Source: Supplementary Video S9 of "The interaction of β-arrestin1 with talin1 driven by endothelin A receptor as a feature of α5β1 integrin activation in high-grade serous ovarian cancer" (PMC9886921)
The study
The authors place spheroids of human ovarian cancer cells on a monolayer of human primary mesothelial cells grown on fibronectin, and test how endothelin-1 (ET-1), its receptor, integrin α5β1 and Rho kinase (ROCK) bear on how the spheroid interacts with that monolayer.

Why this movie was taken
It is the condition with the ROCK inhibitor Y27632 (10 µM) and no added ET-1; Video S10 is Y27632 plus ET-1. Single panel: fluorescence over transmitted light. Magenta is most likely the mesothelial cells, pre-stained with CellTracker Deep Red; the spheroid has no stated label. The spheroid line is unsure: the methods for Deep Red give SKOV3, the results text gives OVCA433. The methods state wide-field time-lapse, ×20 objective, every 30 min for 24 h. No clock or scale bar is visible in the supplied frames.

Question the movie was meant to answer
With ROCK inhibited and no ET-1 added, does the mesothelial layer under and around the spheroid change over time, and if so how and where?

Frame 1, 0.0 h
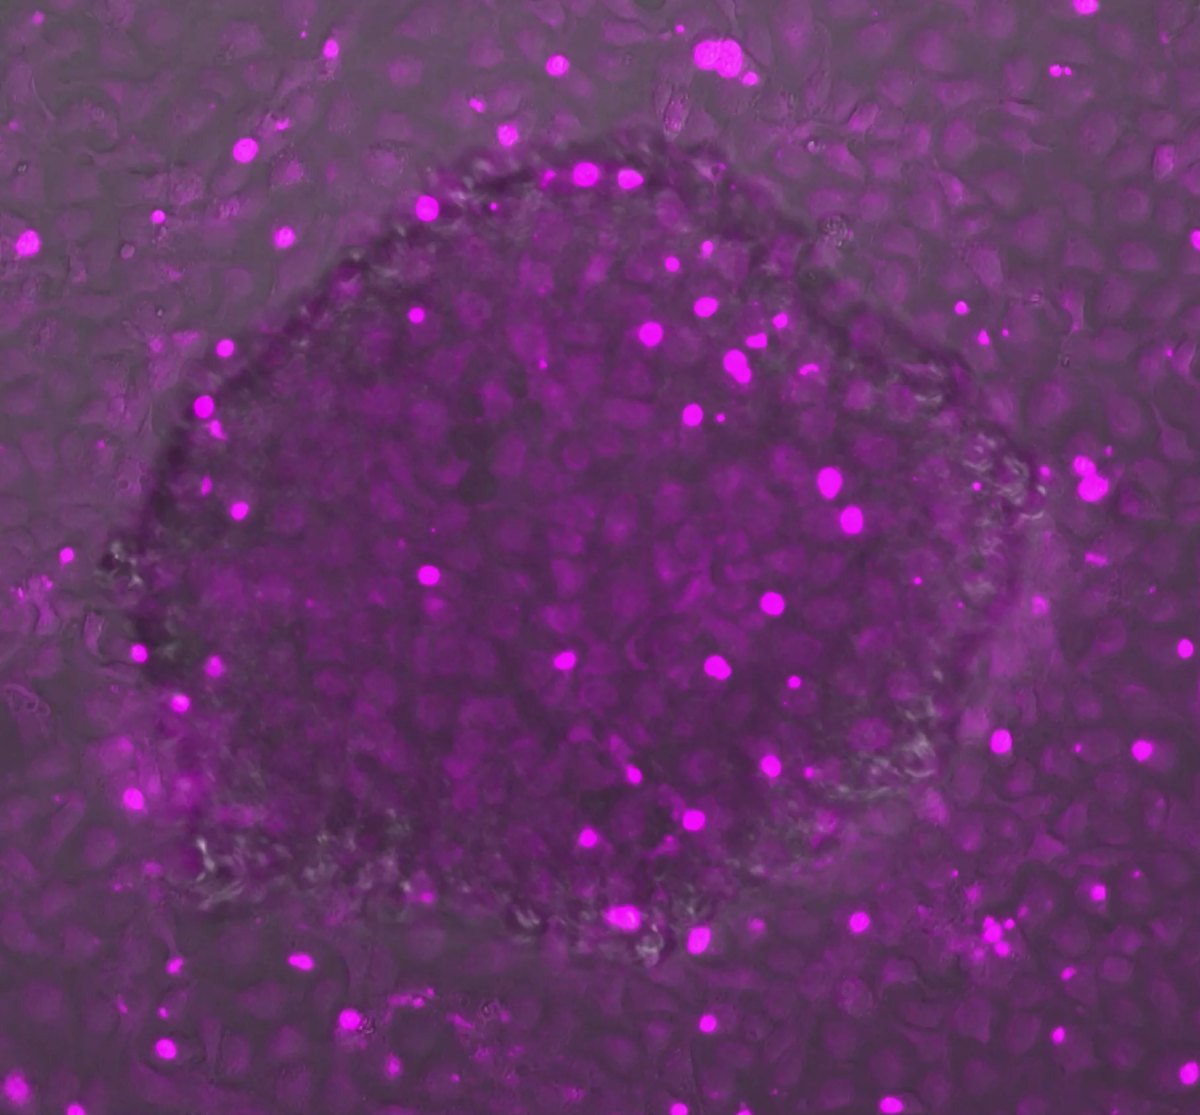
Mesothelial cells form the one-cell-thick lining of the peritoneum and are the barrier an ovarian cancer spheroid must breach to reach the matrix beneath. In other work, spheroids attach, grip the matrix through integrins and pull on it with actomyosin force, so that mesothelial cells lose their hold and are pushed aside, a process called mesothelial clearance (PMC8337086). ROCK supports that force by keeping myosin light chain phosphorylated, and ET-1 is proposed to feed this machinery through its receptor and β-arrestin1. Here Y27632 should weaken contractility without an added ET-1 stimulus. If the drug bathes the whole culture, it would also relax the mesothelial cells, so any change could arise on either side.

At the start, the barrier is nearly complete. Closely packed, dye-loaded mesothelial cells pave the area around the spheroid, and similar profiles continue across its footprint. Left of the footprint's centre, however, the layer lacks label over about one cell's area, with abrupt edges, and a few smaller dark spots lie near the lower rim. These are probably small gaps already present when filming began. The spheroid is a broad, compact mass whose rim is ragged, probably from loosely held cells. The scattered, intensely labelled round bodies are probably rounded, poorly attached or dying mesothelial cells; they lie both outside and within the footprint, so they do not mark spheroid-driven damage.

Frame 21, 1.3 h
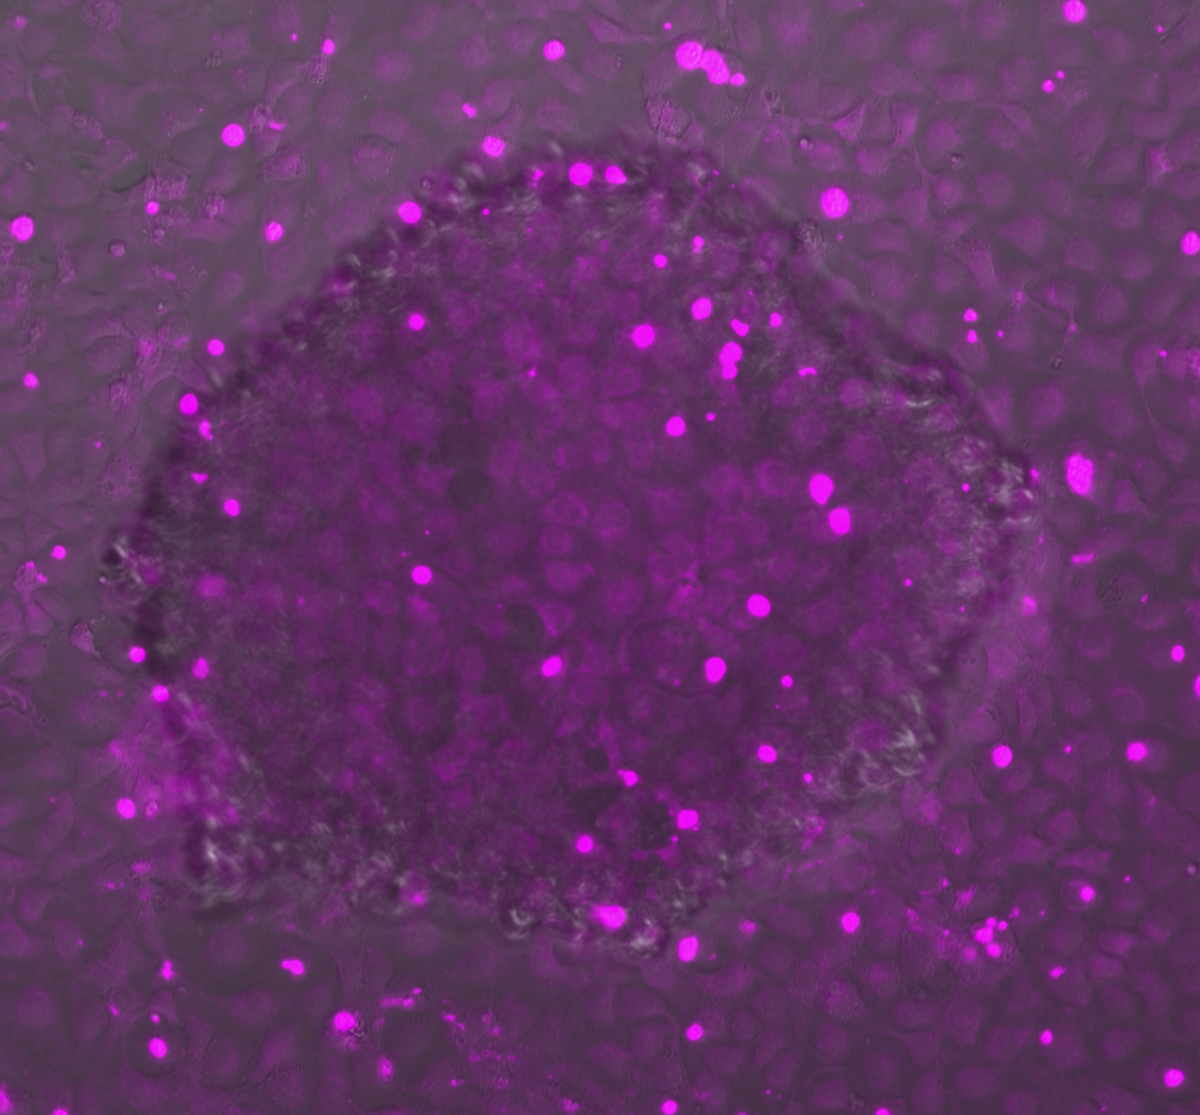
The mesothelial barrier is developing small gaps beneath the spheroid while its cover elsewhere holds. Near the centre of the footprint, a dark space opens between labelled cells by about 0.8 h and reaches roughly half a cell's area by 1.3 h, and another enlarges just inside the upper-right rim beside rounded cells. The gap left of centre, present from the start, has widened only slightly. Their abrupt edges among in-focus neighbours make real gaps likelier than dim cells or a focus change. They could reflect early spheroid traction, or mesothelial cells shifting on their own.

Around the spheroid, dye-loaded cells stay closely packed, with no margin of displaced cells piling up at its edge. The spheroid keeps nearly the same outline, apart from a slight inward shift of its ragged lower-left border, so its cells have not begun to spread over the layer. This fits weak traction with ROCK inhibited, but spheroids may also need time to form α5β1 adhesions.

A granular, strongly labelled round cell appears abruptly beside the spheroid's upper-right rim and then stays. It probably settled from the medium, though rounding up in place is possible.

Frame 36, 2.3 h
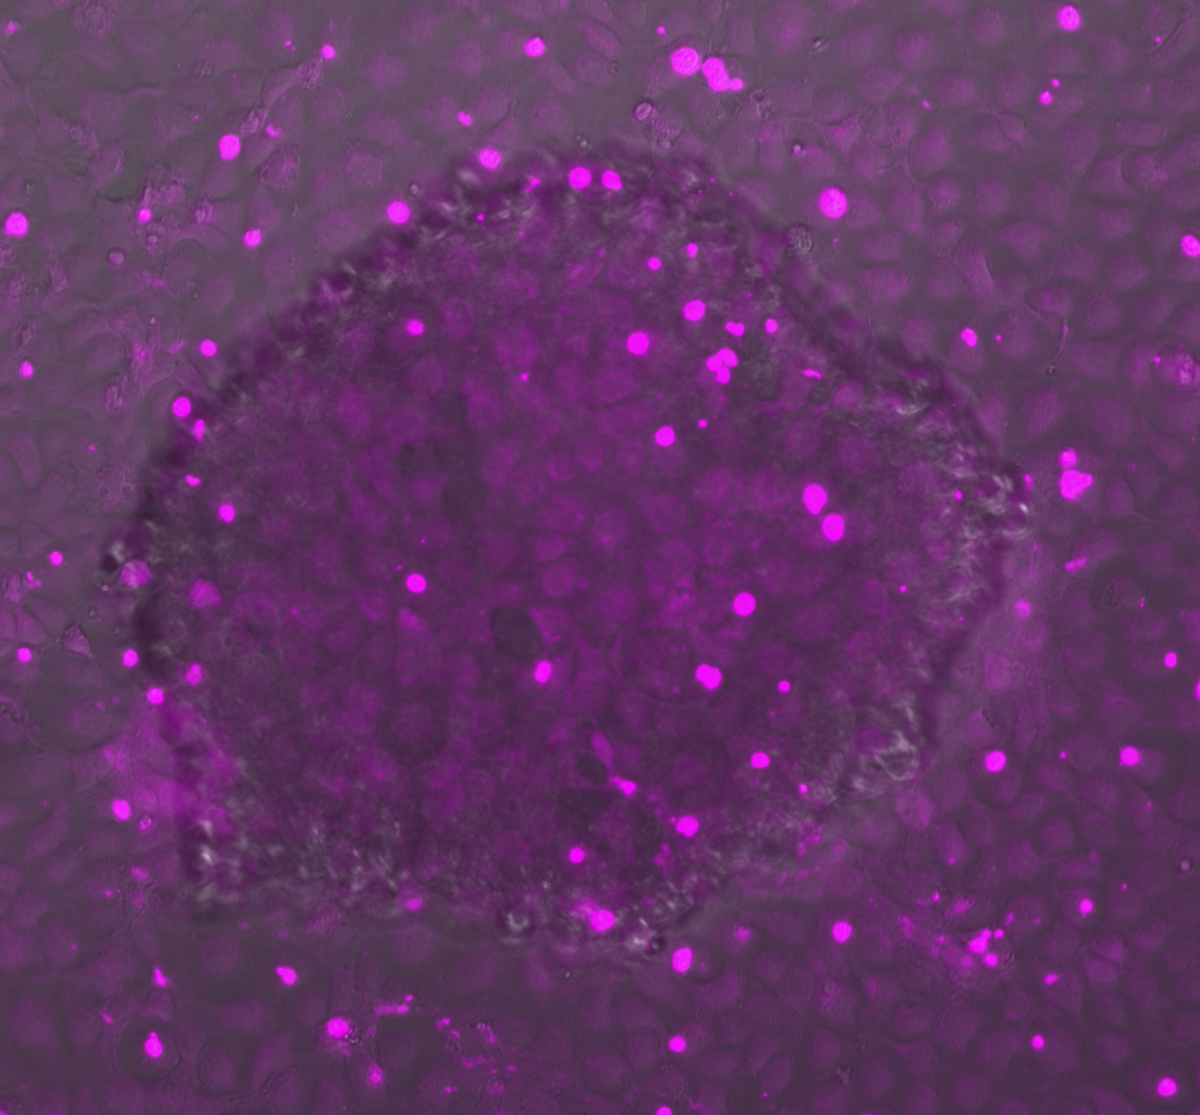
The mesothelial barrier is still largely continuous, but gaps within it are growing beneath the spheroid. The central gap enlarges by about half, to nearly one cell across, and keeps a clean, rounded edge. The gap left of centre widens slightly and gains a small satellite space on its outer side, separated by a strip of labelled cytoplasm, as if a cell there were losing contact with its neighbours. The gap inside the upper-right rim also enlarges. Closer to the lower rim, a labelled cell develops a tapered extension from about 1.7 h, beside another dark space. It is probably a mesothelial cell elongating along or into free space. Y27632 often promotes such thin protrusions in other cells by lowering contractility.

The spheroid's rim does not advance and no cleared margin opens around it, so any loss of cover is confined to its underside. The gaps could reflect slight spheroid traction or the mesothelial cells' own movement.

The granular cell beside the upper-right rim loses its smooth outline and separates into a lobed cluster with a smaller body, probably blebbing or fragmentation of a dying cell.

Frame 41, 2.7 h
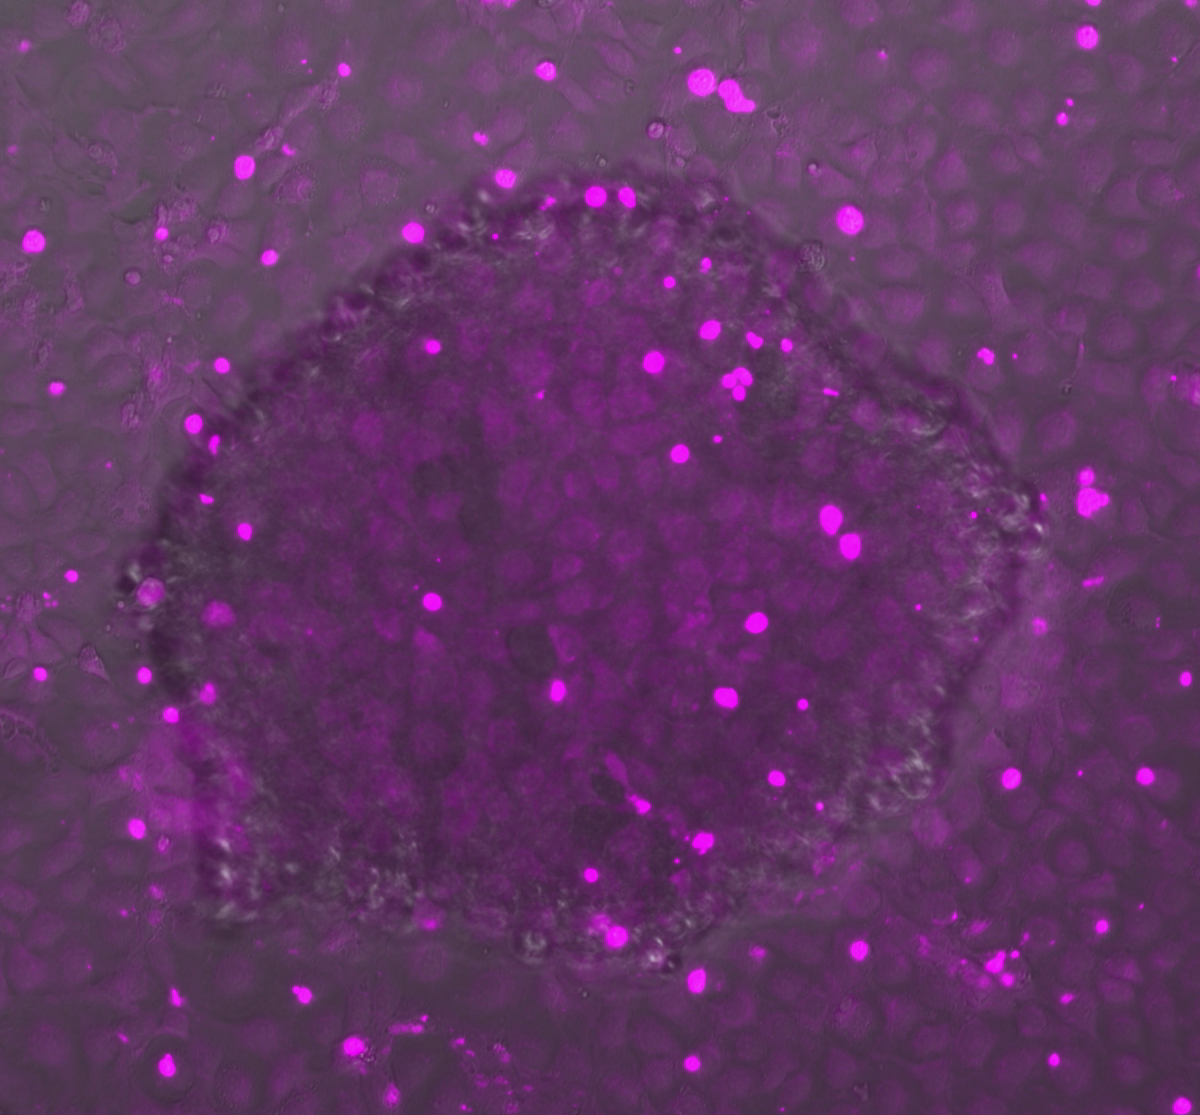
The barrier holds around the spheroid, and its gaps beneath it change little over this short step. Spheroid, mesothelial cells and rounded bodies all shift together by about the same distance at the end of the interval. This is most likely a stage movement, so it should not be read as the spheroid migrating or dragging the layer.

Allowing for that, the spheroid's border neither spreads nor contracts, and labelled cells remain packed up to it. The central gap is neither clearly wider nor refilled, and the dark space beside the tapered cell remains. The gap left of centre is at most slightly larger, still bordered by intact labelled cells and flanked by its satellite space. Gaps that keep the same edges through a stage shift are unlikely to be a focus artefact, so the layer does lack labelled cover at these places.

No rapid, coordinated retreat is visible. That fits low traction under ROCK inhibition, but slow adhesion would look the same. The fragmenting cell beside the rim stays lobed, with no visible effect on the layer around it.

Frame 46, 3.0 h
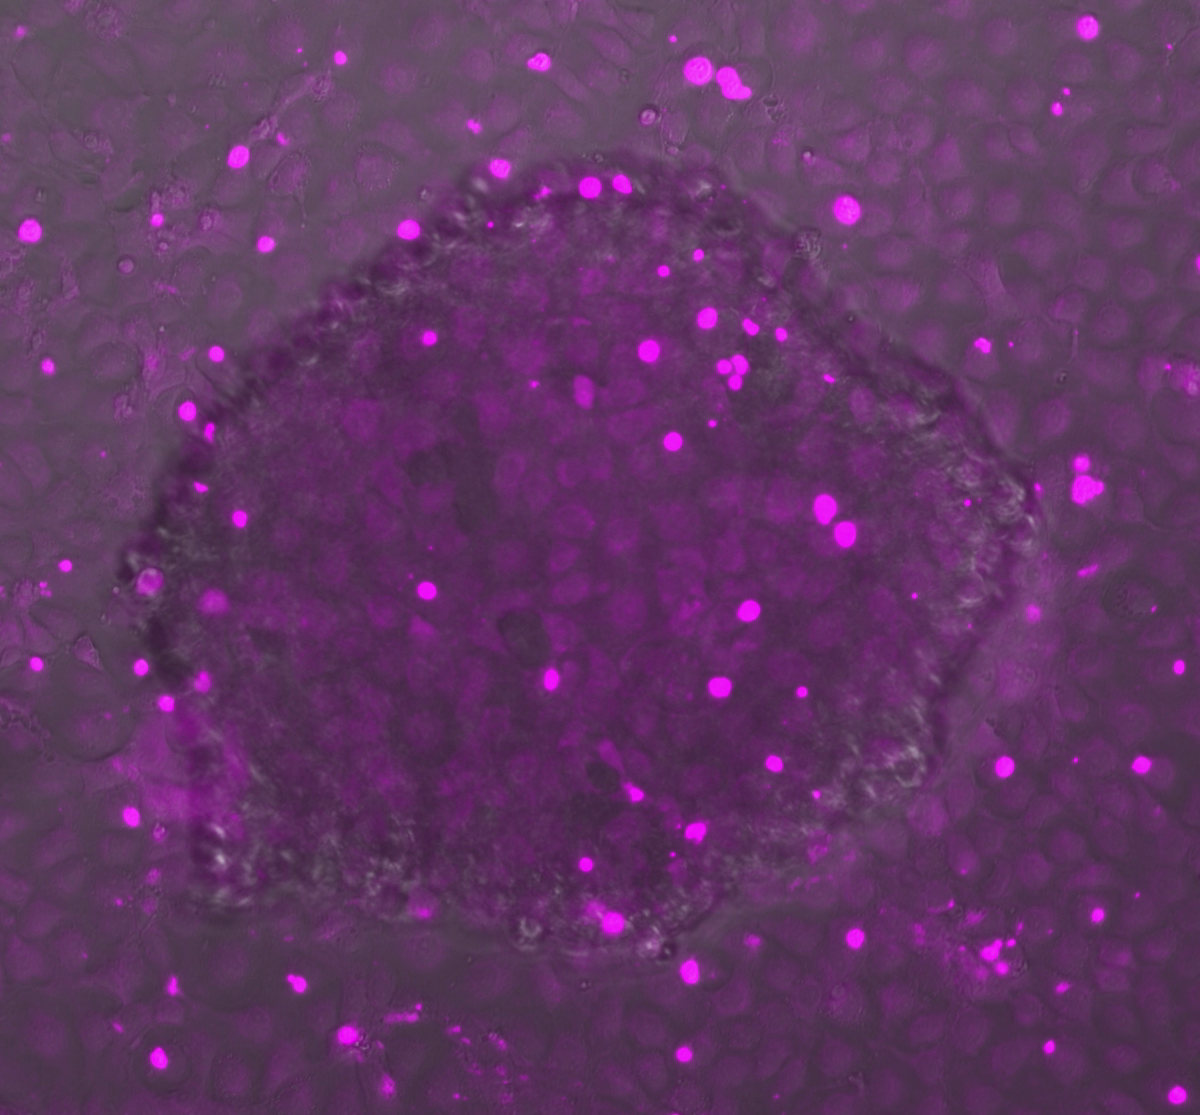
Beneath the spheroid, the mesothelial gap left of centre is slowly merging with its satellite space, while the barrier outside remains in place. Together they now cover about two cells' area, and the labelled strip between them is thinner. The whole field shifts together once more, so that movement is not migration.

Within the upper central footprint, one cell becomes a distinct, smooth oval, brighter than its neighbours but dimmer than the rounded bodies. It is probably a mesothelial cell drawing up and growing thicker, which concentrates its dye, either to divide or to detach. A change in focus is less likely, because nearby cells do not brighten with it. I see no gap opening beside it yet.

The central gap persists without clear widening, and the tapered cell keeps its position beside its dark space. Loosely held cells on the spheroid's right rim rearrange without advancing over the layer. A rounded body beyond the upper rim becomes lobed, probably blebbing as it dies; its distance from the spheroid suggests background cell loss rather than clearance.

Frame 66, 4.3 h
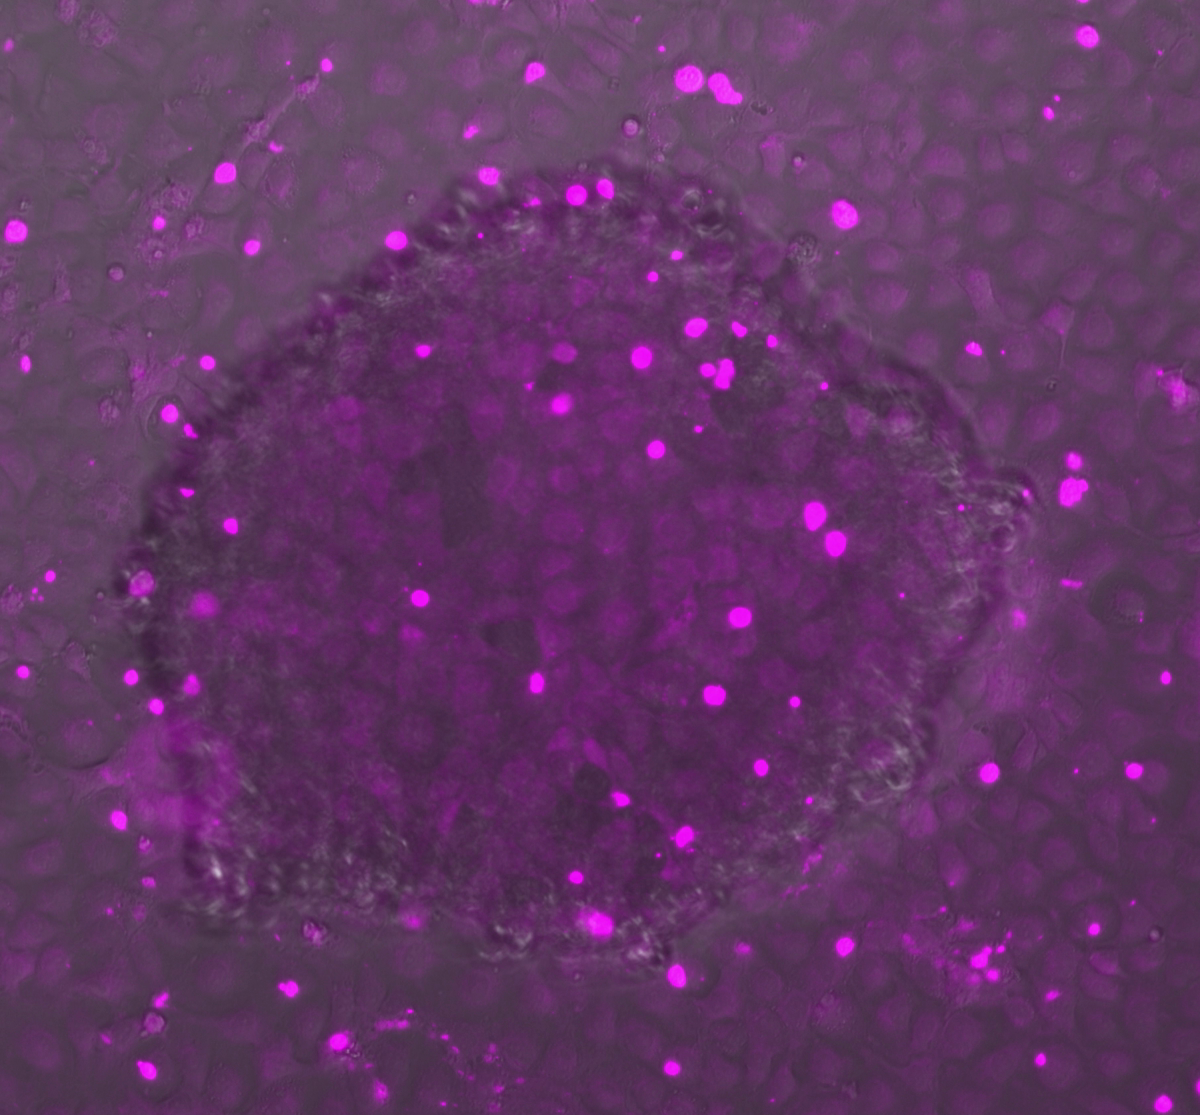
Mesothelial cells are rounding up one at a time beneath the upper central spheroid, and at least one leaves a space behind. The oval cell noted earlier is compact and nearly as strongly labelled as the older rounded bodies by about 3.5 h, so its cytoplasm has probably thickened as it lost spread contact with the fibronectin. A dark space opens beside it at the same time, probably ground it vacated. By 4.1 h a second cell across that space becomes a distinct, moderately bright oval. I see no cell splitting in two, so detachment or early death now looks likelier than division, though mitotic rounding is not excluded.

The older gaps persist. The left-central one enlarges a little, the one inside the upper-right rim grows by about a third beside several rounded bodies, and the central one changes from round to wedge-shaped as a neighbour extends along its side. A rounded cell or bleb bulges from the spheroid's right rim from about 3.7 h, but the rim does not advance. Both single-cell rounding and movement of intact neighbours could therefore be opening the layer, and spheroid traction could contribute to either.

